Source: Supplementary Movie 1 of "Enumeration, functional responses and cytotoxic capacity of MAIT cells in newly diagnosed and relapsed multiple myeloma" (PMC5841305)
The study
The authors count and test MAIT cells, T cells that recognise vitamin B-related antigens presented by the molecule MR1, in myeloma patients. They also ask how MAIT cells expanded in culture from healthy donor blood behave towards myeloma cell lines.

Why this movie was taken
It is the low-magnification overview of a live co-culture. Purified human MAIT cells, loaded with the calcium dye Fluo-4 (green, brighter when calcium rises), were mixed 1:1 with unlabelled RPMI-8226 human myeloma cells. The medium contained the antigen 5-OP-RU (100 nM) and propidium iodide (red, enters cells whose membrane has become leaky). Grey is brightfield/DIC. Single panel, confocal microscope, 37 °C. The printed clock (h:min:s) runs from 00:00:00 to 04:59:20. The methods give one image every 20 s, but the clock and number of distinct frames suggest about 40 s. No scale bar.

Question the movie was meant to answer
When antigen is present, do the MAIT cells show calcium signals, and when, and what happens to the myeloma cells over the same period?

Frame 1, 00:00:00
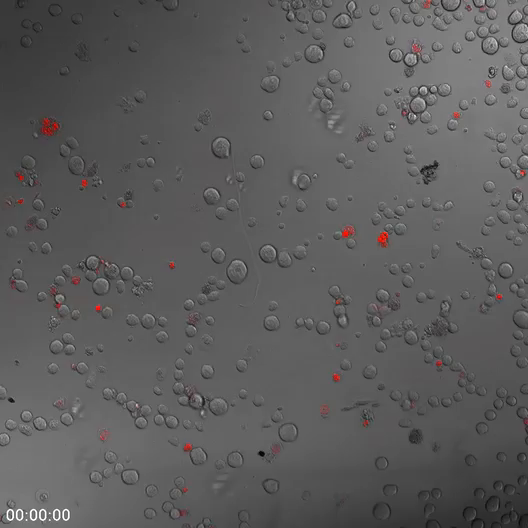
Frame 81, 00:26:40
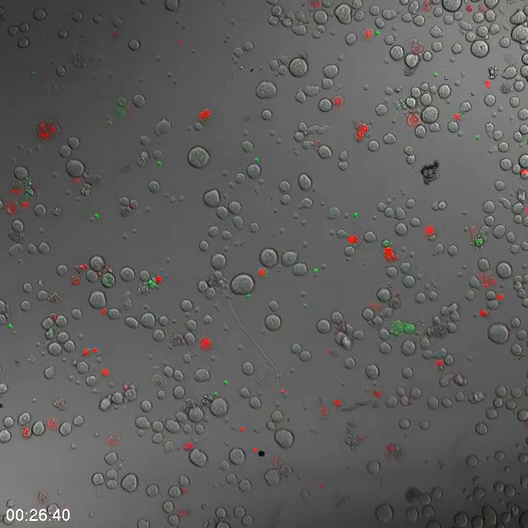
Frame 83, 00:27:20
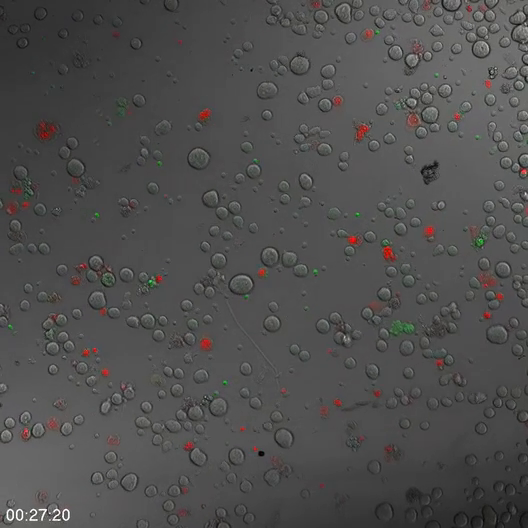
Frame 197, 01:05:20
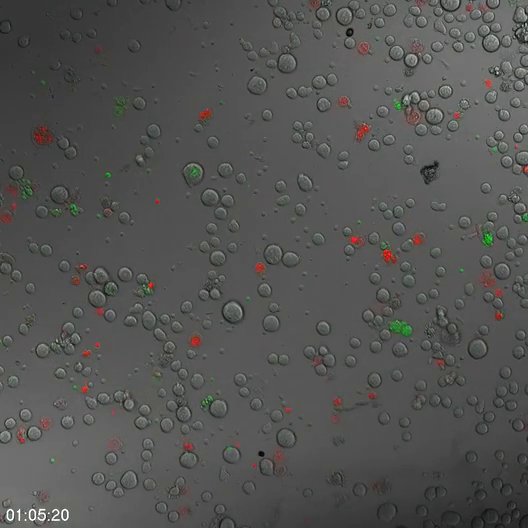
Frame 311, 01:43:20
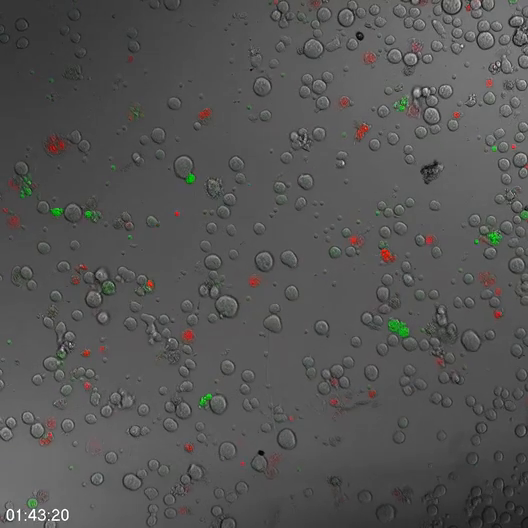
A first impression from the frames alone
Fluo-4-bright small cell may pass through or emerge from a living myeloma-sized cell. Frames: from about 0:32 to 1:25 the Fluo-4 patch lies within the outline of the large cell, which stays round and excludes propidium iodide. The patch then moves to the rim, roughly doubles in signal, and is a smooth small cell outside it by 1:43. The notes favour a MAIT cell lying over or under the large cell. Inference: temporary cell-in-cell entry (emperipolesis or entosis with escape) would look the same, would expose a MAIT cell to a closed contact, and could explain the late sharp calcium rise on exit. A single focal plane cannot separate these.

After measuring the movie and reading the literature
Glowing immune cell overlaps, then leaves, a myeloma cell
A calcium-bright small cell, probably a MAIT cell, shows within the outline of one myeloma-sized cell for about 55 minutes and then emerges beside it; crawling over or under the cell explains this best, and the one test that could prove it was inside, a depth series, was not recorded.

The test that would decide whether a MAIT cell passed through a living myeloma cell, a depth series with a membrane label, does not exist for this movie, and the DIC under the bright patch is overwritten. What follows is one event in one plane.

The event is real. A green patch grows within the outline of a large round cell from about 32 minutes, moves off centre at about 76 minutes, breaks the outline at about 89-90 minutes and ends as a smooth small cell attached outside. No clear nuclear PI stain is seen in the host through f311.

Two supports for the cell-in-cell reading fail. The brightening does not accompany exit: peak signal rises from 61 to 152 between f243 and f255, while the patch holds its distance from the host centre. Another green body that exits nothing doubles at about the same time. And entry is not seen: nothing of suitable size crosses the outline in frames 1-119, and host area does not rise as the patch appears (495±9 to 489±10 px). Entry before filming cannot be excluded.

How often does overlap happen? A scan of 45 frames of Movie 1 gave 13 tracks with green inside an outline; 2 of 13 are a small patch within an unlabelled round cell. The second is informative: a small green body appears at the rim, lies within the outline hugging the rim for several minutes, and is outside again about 10 minutes later. In Movie 3 an NK cell does the same. Thus 2 of 2 events with filmed arrival go outside, within, outside, though neither has depth data. The authors themselves state that MAIT cells migrated over the surface of myeloma cells, and Figure 7C shows green across a second target, labelled as MAIT calcium flux.

Some measurements do not help. The patch narrows from 77-87 to 46-56 px, but by f209, well before exit. In Movie 4 green broadens over the second target for only two or three frames and then narrows while still over it. Haze in the host falls after exit, but the early value is probably mixed with the patch. The main event also lasts about 57 minutes, longer than the control.

Killing from inside is published for NK cells with proven enclosure (PMC9016064; see also PMC3824662). Nothing here shows enclosure: 0 of 3 other movies, no vacuole. The host fragments about 75 minutes after exit, within the range in Figure 7B; cause is untested. I put surface crawling at about 75%, open indentation 12%, enclosure 7-8%. Interest is low.

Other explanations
1. Deep but open indentation (about 12%). For: smooth outline curves round the body at f243-261. Against: no pocket resolved.
2. Temporary cell-in-cell and escape (about 8%). For: not excluded in one plane; the long stay (about 57 min, f97-267) is longer than the ~10 min control. Against: no entry seen in f1-119, no host enlargement, no visible vacuole; proven enclosure 0 of 3 other movies. Needs z-stack and membrane dye: not available.
3. Host's own Fluo-4/calcium signal at first (about 4%). For: Movie 2's target is green throughout. Against: little host green after exit, with the caveat given.
4. Focus, gain or compression alone (about 1%): most references did not brighten together, but chroma is stored at about 2 px.

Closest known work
Nearest: PMC5841305 (passages read), same assay and surface migration stated; what is left here is only one more example in Movie 1, with the order brightening then emergence.
PMC9016064 (opened, passages): NK92MI inside liver cancer cells kill from within; enclosure proven by imaging and TEM; different cells.
PMC3824662 (opened, passages): killer cells inside MCF7/A431 become wrapped in an expanding vacuole and mostly die; says internalised cells can be released intact. No vacuole is visible here.
Abstracts only: PMC5321563 (lymphocytes inside liver endothelium), PMC6490704 (review). One search for MAIT with cell-in-cell found none, a limited search.

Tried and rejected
Inner outline from red/blue channels: overwritten by green. Host-only hull area: unstable, 189-511 px, discarded. Reference windows of a check misplaced, replaced in a check. Whole-window green statistics for Movie 3 uninformative because neighbours share the window; its sequence was judged by eye. Hand scan of green sites missed the second event and two cells; replaced by the scan in a check.

